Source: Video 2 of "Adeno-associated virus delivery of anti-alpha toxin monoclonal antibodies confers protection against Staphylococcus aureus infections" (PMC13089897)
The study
The authors give mice an adeno-associated virus (AAV) carrying the gene for MEDI4893, a human monoclonal antibody against Staphylococcus aureus α-toxin, so that the animals make the antibody themselves. They then test how these mice respond to purified toxin and to infection.

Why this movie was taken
It is the AAV-MEDI4893-treated case; a separate movie shows an untreated control. The liver of a living, anaesthetised C57Bl/6 mouse is filmed by spinning-disk intravital microscopy (10× objective). Red: platelets (CD49b-AF647). White: Kupffer cells, the resident liver macrophages (TIM-4-BV421). Dull green: hepatocytes (autofluorescence). Single panel, opening with a title card. The recording covers 20 min; 4 µg α-toxin is injected intravenously at 1 min. No bacteria are given. No clock is visible in the frames supplied. A small bar at lower right is unlabelled; the matching figure gives a 50 µm scale bar, but it is unsure that this applies to the movie.

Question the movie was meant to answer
How do platelets in the liver vessels behave before and after toxin injection in an AAV-MEDI4893-treated mouse, and does anything change over time?

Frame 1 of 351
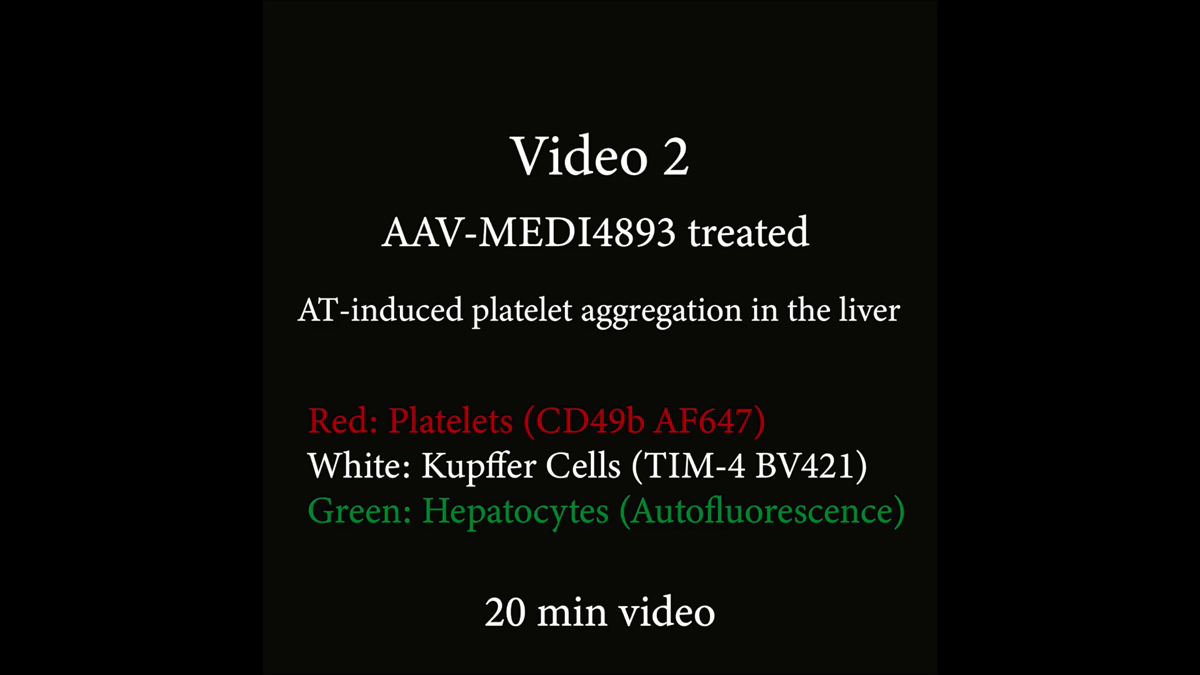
The system is the blood-filled sinusoids of a living mouse liver, narrow capillaries running between plates of hepatocytes. Kupffer cells, marked by TIM-4, sit inside these vessels and sample the slow-moving blood, while platelets, marked by CD49b (the integrin α2 subunit), pass through in the flow. In healthy mice, other work shows platelets making brief "touch-and-go" contacts with Kupffer cells and then moving on, so little platelet signal should stay in one place.

The experiment probes what happens when α-toxin enters this circulation. In other studies, the toxin binds ADAM10 on host cells and assembles into a heptameric membrane pore; calcium entry and ADAM10 activation then alter platelet behaviour and promote aggregates that lodge in liver sinusoids. MEDI4893 binds the toxin and blocks its attachment to cells, so antibody already circulating from the AAV-delivered gene could intercept toxin before it reaches platelets. Lasting, growing CD49b patches after injection would argue for incomplete protection; a stable pattern would be consistent with neutralisation, judged against the untreated control.

No tissue is visible yet, only the title card, so the liver's baseline state is still unknown. Its phrase "AT-induced platelet aggregation" names the process being tested and is not evidence that aggregation occurs here.

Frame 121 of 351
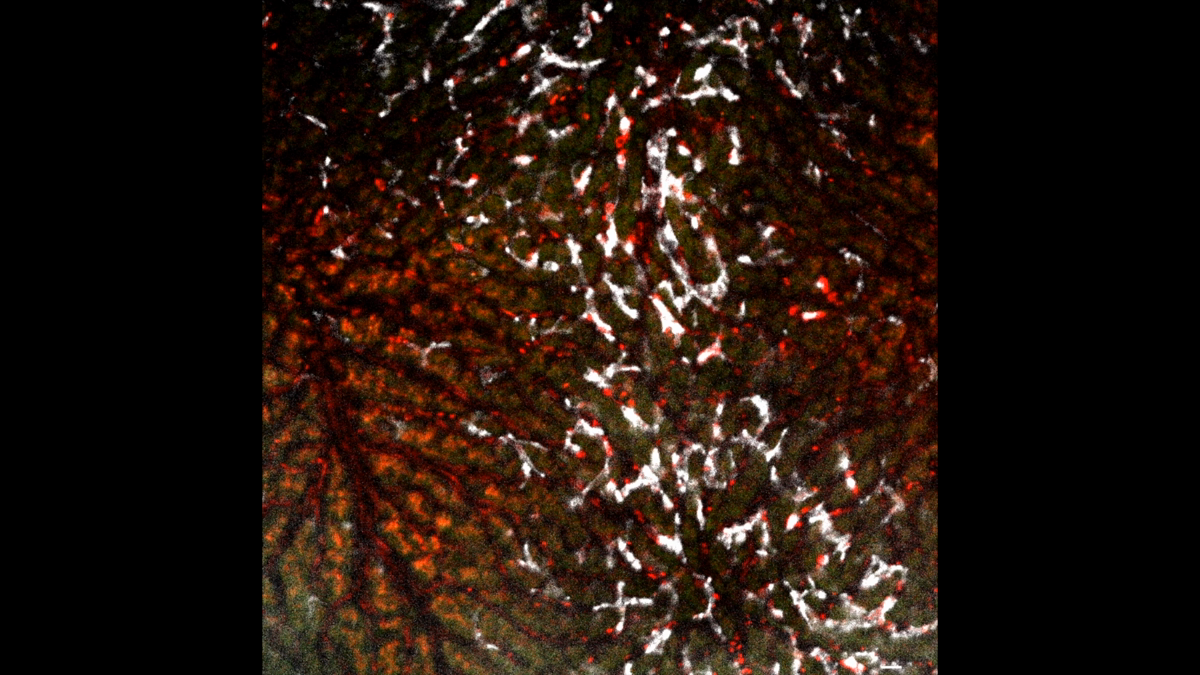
The liver's sinusoidal network now comes into view, with Kupffer cells branched along the vessels and CD49b signal mostly in small, separate spots, many against Kupffer cells. That placement fits platelets touching or adhering to macrophages, but one tissue image cannot separate a passing contact from a lasting one. A few larger CD49b patches could be small platelet clusters, and the two largest each abut a TIM-4-positive cell; NK cells also carry CD49b in C57Bl/6 mice. No widespread platelet plugs fill the sinusoids.

Kupffer cells are dense through the middle and sparse where sinusoids converge on a dark vessel, probably a central venule. This fits the periportal bias of Kupffer cells known from other mouse work. The diffuse orange hepatocyte signal near that vessel is probably autofluorescence entering the platelet channel, so it should not count as aggregation.

This is the first image after the title card. If the footage opens with the recording, toxin is still about a minute away, and platelets already sitting on Kupffer cells belong to the baseline.

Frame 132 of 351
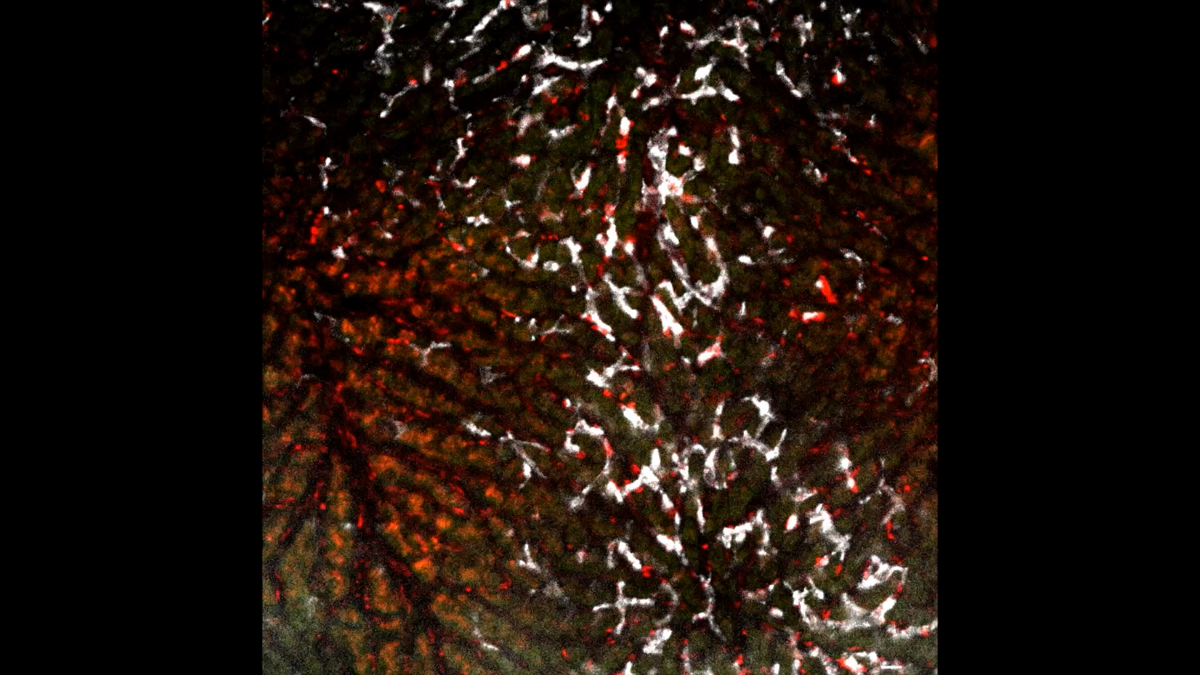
Platelets in the flowing blood are caught as separate bodies in the current frame, while those held beside Kupffer cells largely stay put. For the rest of the interval, CD49b forms a faint haze and streaks in the sinusoids and central venule, probably fast platelets blurred during exposure. The haze thins by about a fifth as the interval runs, but compact, bright bodies in the venule and its feeding sinusoids appear in this one frame only.

A momentary slowing of blood, or less blur in that exposure, is the simplest explanation, because either would turn passing platelets from smears into dots. Small circulating aggregates could look alike and cannot be excluded from one frame. If the frames span 20 min evenly, about 5 s apart, this is roughly 50 s into the recording and just before the 1-min injection, so the change is probably not a response to toxin.

Several CD49b patches on or near Kupffer cells persisted throughout, so these are attachments lasting most of a minute rather than passing contacts, and they belong to the baseline. No widespread plugging is visible.

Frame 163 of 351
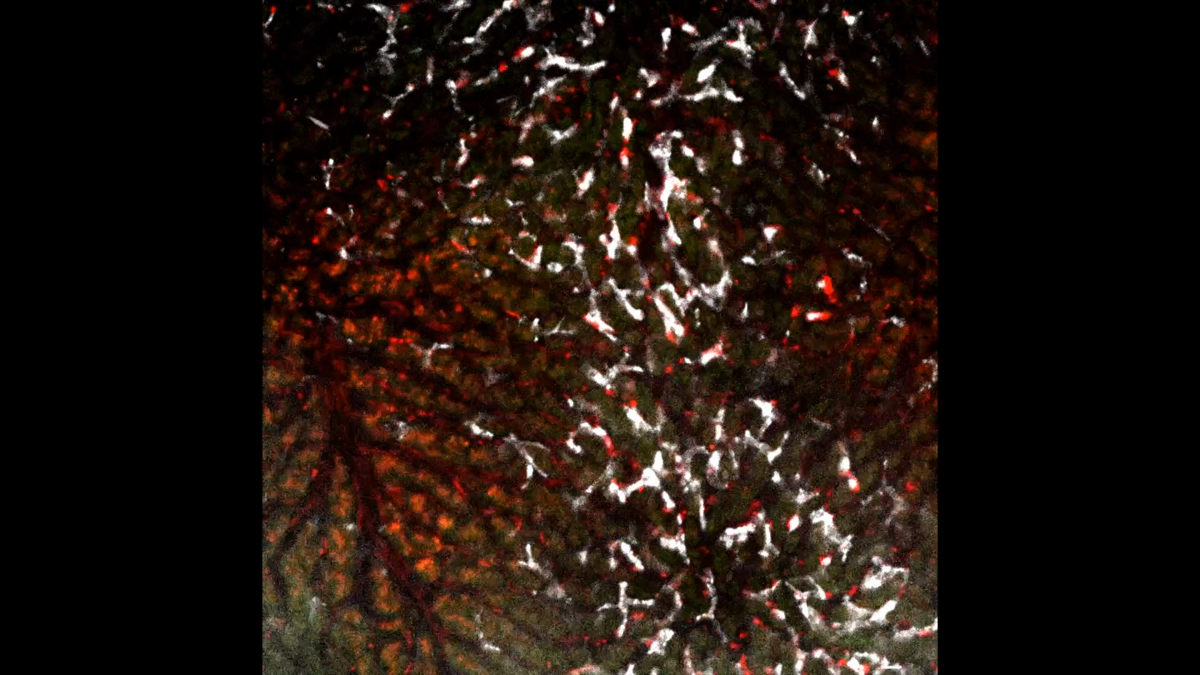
Platelets keep streaming through the central venule across the expected time of toxin injection, and no blockage follows. The compact CD49b bodies vanish by the next frame, return in one further frame early on, and are otherwise replaced by haze and streaks. Two isolated moments some 25 s apart are better explained by brief changes in flow or blur than by aggregates building up.

Attached platelets still turn over locally. A beaded cluster in a sinusoid just above the dark central vessel compacts and then shrinks, and a cluster at a Kupffer cell higher in the field loses nearly half its area. The two largest CD49b patches, each abutting a Kupffer cell, barely change.

The area of bright CD49b falls by roughly a quarter over this interval while hepatocyte autofluorescence in the same channel does not fall. Platelets leaving the wall or fading of the label could both cause this. The untreated control shows a similar early decline, so it is not evidence of protection. By now toxin has probably circulated for two to three minutes.

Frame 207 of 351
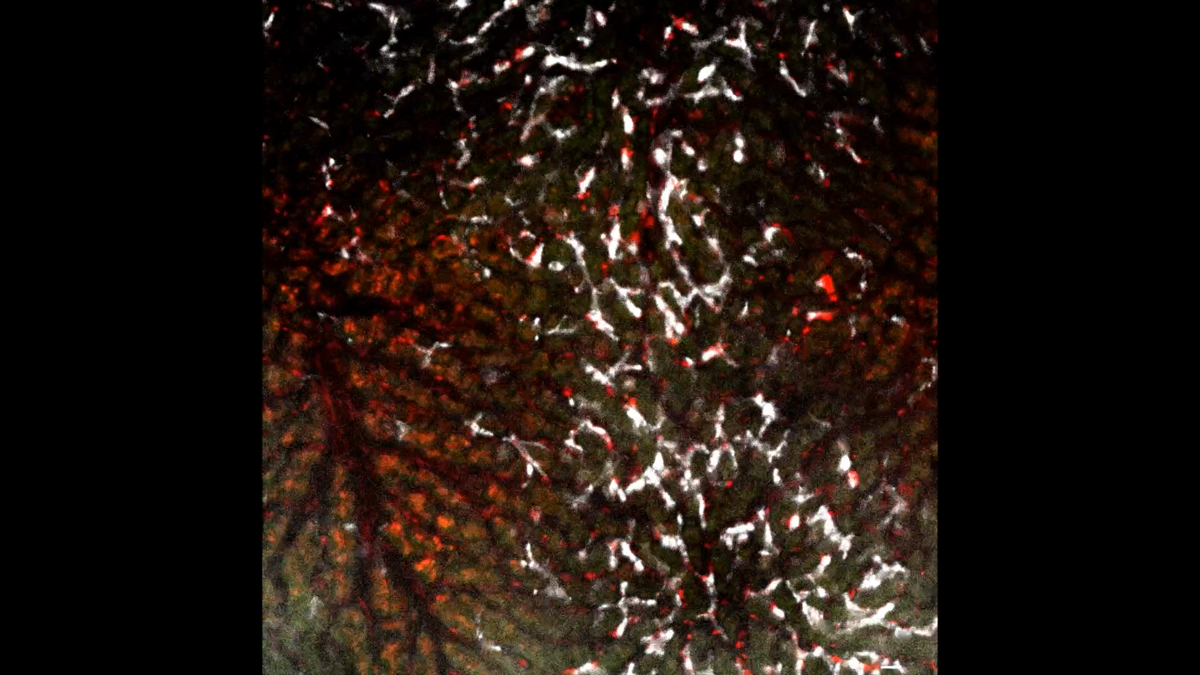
Platelets keep attaching and releasing at individual sites along the sinusoids, without building into vessel-filling plugs. A CD49b spot settles early beside a Kupffer cell and is still there at the end, while the cluster next to another Kupffer cell shrinks to a faint remnant. Many smaller spots come and go. The arc of platelets along one Kupffer cell and the two largest patches, each abutting a TIM-4-positive cell, stay put without clear growth, so their persistence does not show a new response.

Haze from fast-moving platelets remains in the central venule, broken by isolated frames of streaks or compact bodies. Their recurrence minutes apart makes passing changes in flow or blur the likelier cause, although small clusters washing through remain possible.

If frames are evenly spaced over 20 min, about seven and a half minutes have passed, so toxin has circulated for more than six. In the untreated control, CD49b cover has only begun to climb at this time, so the lack of escalation here fits neutralisation but is not yet a strong test of it.

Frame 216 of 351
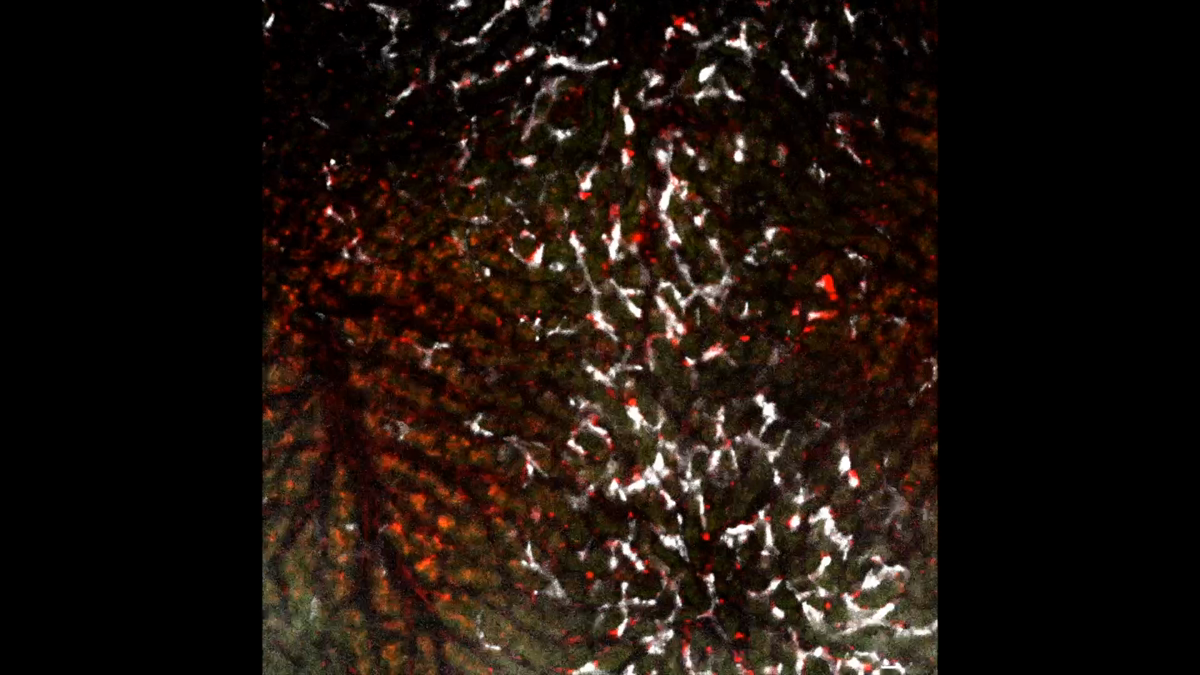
Platelets are still streaming through this part of the liver, and their exchange at the vessel wall stays small and local. CD49b streaks lie along the central venule and its feeding sinusoids, then fade and return from frame to frame, so blood is evidently still draining there. Because this streakiness keeps recurring, the compact bodies seen earlier need not have been a response to toxin.

Attachment and release go on side by side. A platelet spot near the Kupffer cell that carries the platelet arc holds for most of the interval and is gone by the end, while a new spot grows at the far end of the arc and stays. In a vessel higher up, a loose cluster draws into a rounder body without lasting growth, perhaps as platelets rearrange or some leave. The two largest CD49b patches, each against a Kupffer cell, are unchanged.

This interval probably spans under a minute, so it adds only modest support for toxin being neutralised.

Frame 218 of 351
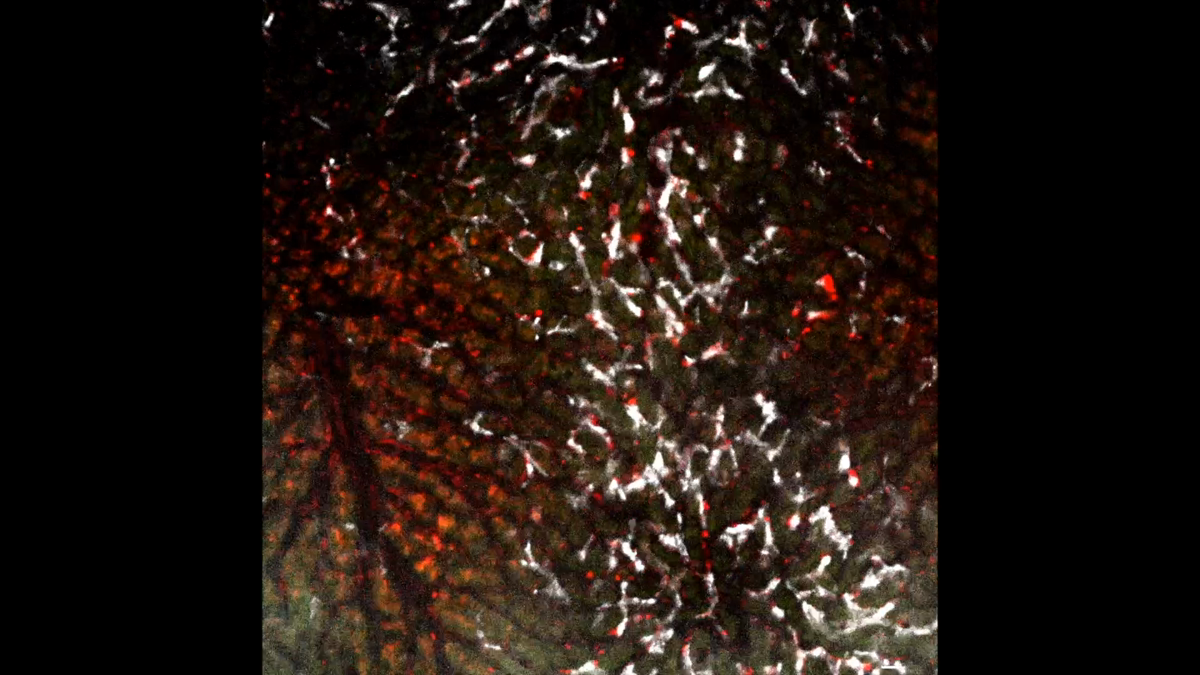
Platelets are draining through the sinusoids into the central venule, and the pattern of their flow changes within seconds. CD49b in the venule goes from faint streaks to a smooth haze, then to sharper streaks that also line the sinusoids joining it. These lines probably trace platelets carried in converging blood streams, with speed or focus deciding whether they look smooth or streaked. Since this pattern has already come and gone several times, it is weak evidence for circulating aggregates.

Elsewhere, one platelet spot settles beside a Kupffer cell midway and remains, while another small spot near a different Kupffer cell has gone. In a sinusoid lower in the Kupffer-rich region, a platelet that was already held in place is joined in the current frame by several others in single file. They could be passing, or briefly caught behind it; only their persistence would suggest a forming string. The large CD49b patches do not grow, so the lack of plugging continues, but over too short a time to strengthen the case for neutralisation.

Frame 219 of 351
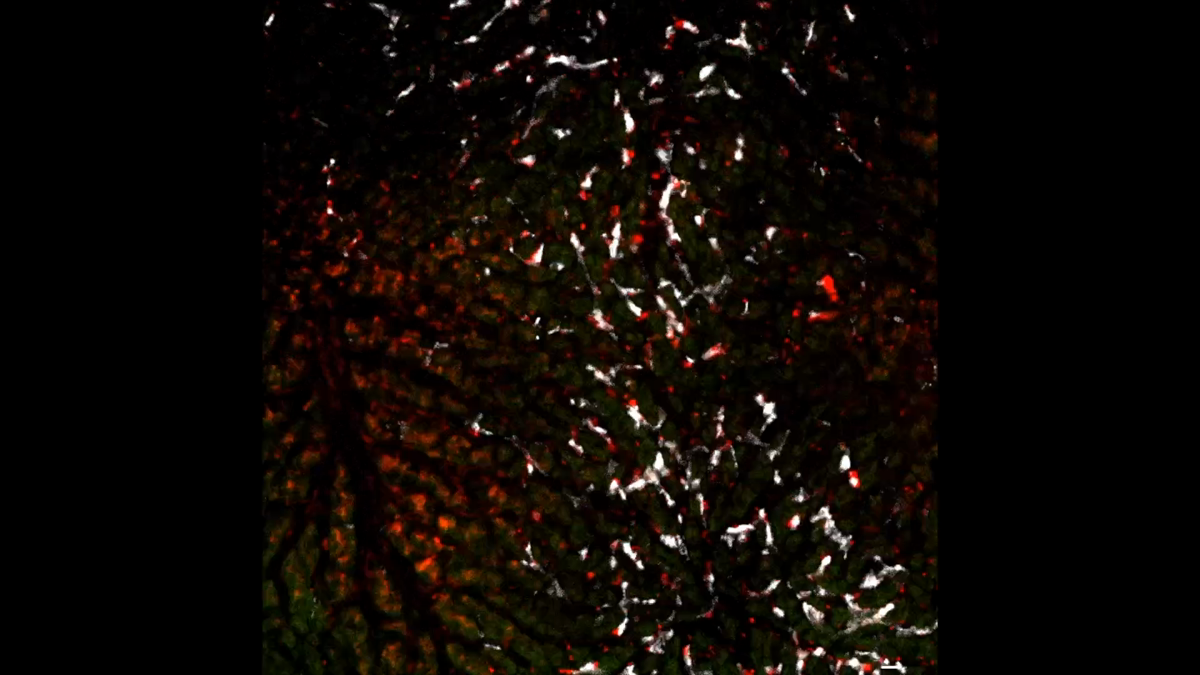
Platelets held along the sinusoids mostly stay put, while the single-file row seen in the previous frame has already broken up. Its compact CD49b bodies are gone from that vessel, leaving faint patches, although comparably bright platelets beside nearby Kupffer cells remain visible. The row was therefore probably platelets passing or briefly held up, not a growing string; the member that had been held in place is much fainter, but this dim frame cannot show whether it left.

Platelets still lie along the arc-bearing Kupffer cell, and the two largest CD49b patches, each against a TIM-4-positive cell, persist without growing. A few small spots are new, including one beside a Kupffer cell near the central venule, but one frame cannot show that they have attached.

TIM-4, CD49b and autofluorescence all dim at once, pointing to an imaging change, so the fainter venule haze does not show stalled flow or platelet loss. Kupffer cells and the lasting platelet patches stay in register with the frame before, so nothing suggests that the recording was interrupted.

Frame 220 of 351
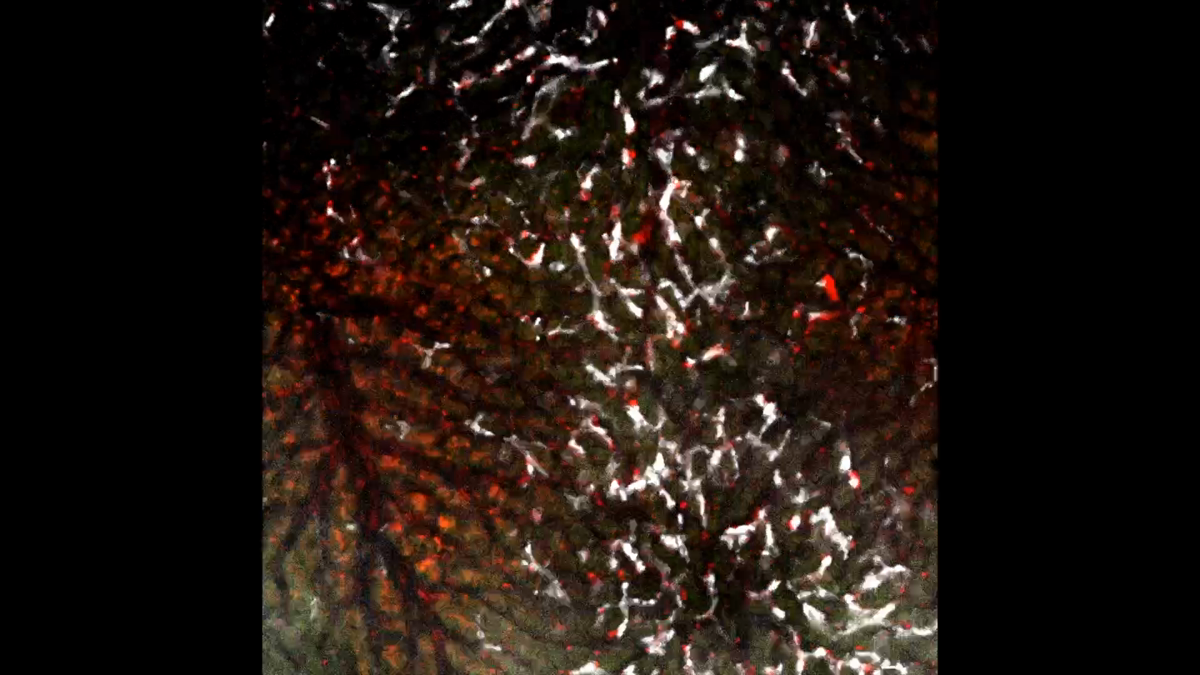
Platelets and Kupffer cells keep their overall arrangement here, with no visible surge of aggregation. Kupffer cells seem to spread and regain fine processes only in contrast to the dim frame before; their TIM-4 signal, and the hepatocyte autofluorescence, simply return to the level of a few seconds earlier. This is recovery from a one-frame imaging dip rather than macrophage activation.

Platelets persist along the arc-bearing Kupffer cell, and the two largest CD49b patches remain. One patch in an upper vessel of the Kupffer-rich region looks broader and more diffuse, perhaps from platelets joining or loosening, and a few small spots are new. The body that had been held in the lower vessel shows only faintly. None of the new spots yet shows lasting attachment.

The same Kupffer cells lie in the same places and the tissue matches the frame before the dip about as closely as ordinary neighbours match each other, so the recording appears continuous. Toxin has therefore probably been circulating for seven to eight minutes.

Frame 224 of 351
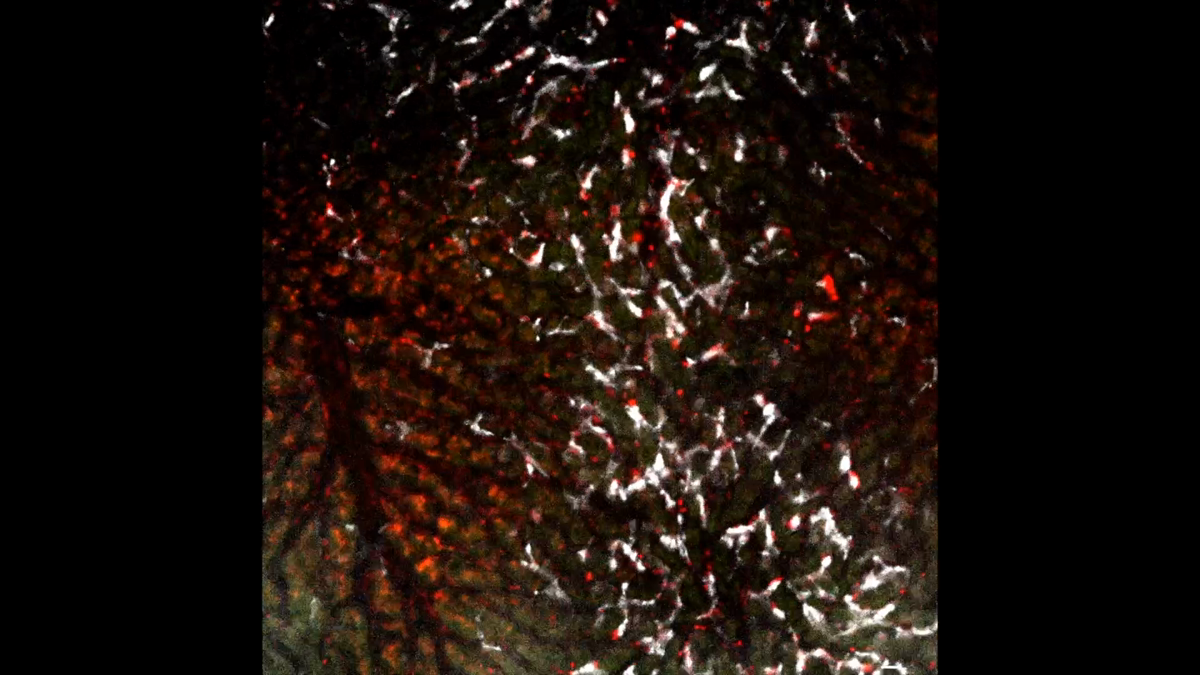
Platelets in two vessels of the Kupffer-rich region show up as separate compact bodies within this interval of about 20 s. In the upper vessel, the broad CD49b patch noted previously gives way to a short row of beads, which rearranges by the current frame. This argues against steady growth there and fits platelets, or small clusters, separating and moving along. In the lower vessel, the body that had been held in place shows clearly again for two frames and is then gone, while other beads lie along the lumen. Scattered spots appear in sinusoids between the two vessels.

The central venule's lumen darkens, but TIM-4 and autofluorescence dim in the same frames, so this is not evidence of slower flow or of platelets being used up in aggregates. No separate bodies stand out in the venule itself.

The largest CD49b patches and the platelets along the arc-bearing Kupffer cell persist without clear growth, and no vessel is visibly plugged. Persistent or enlarging beads would point to aggregation that antibody had not fully prevented.

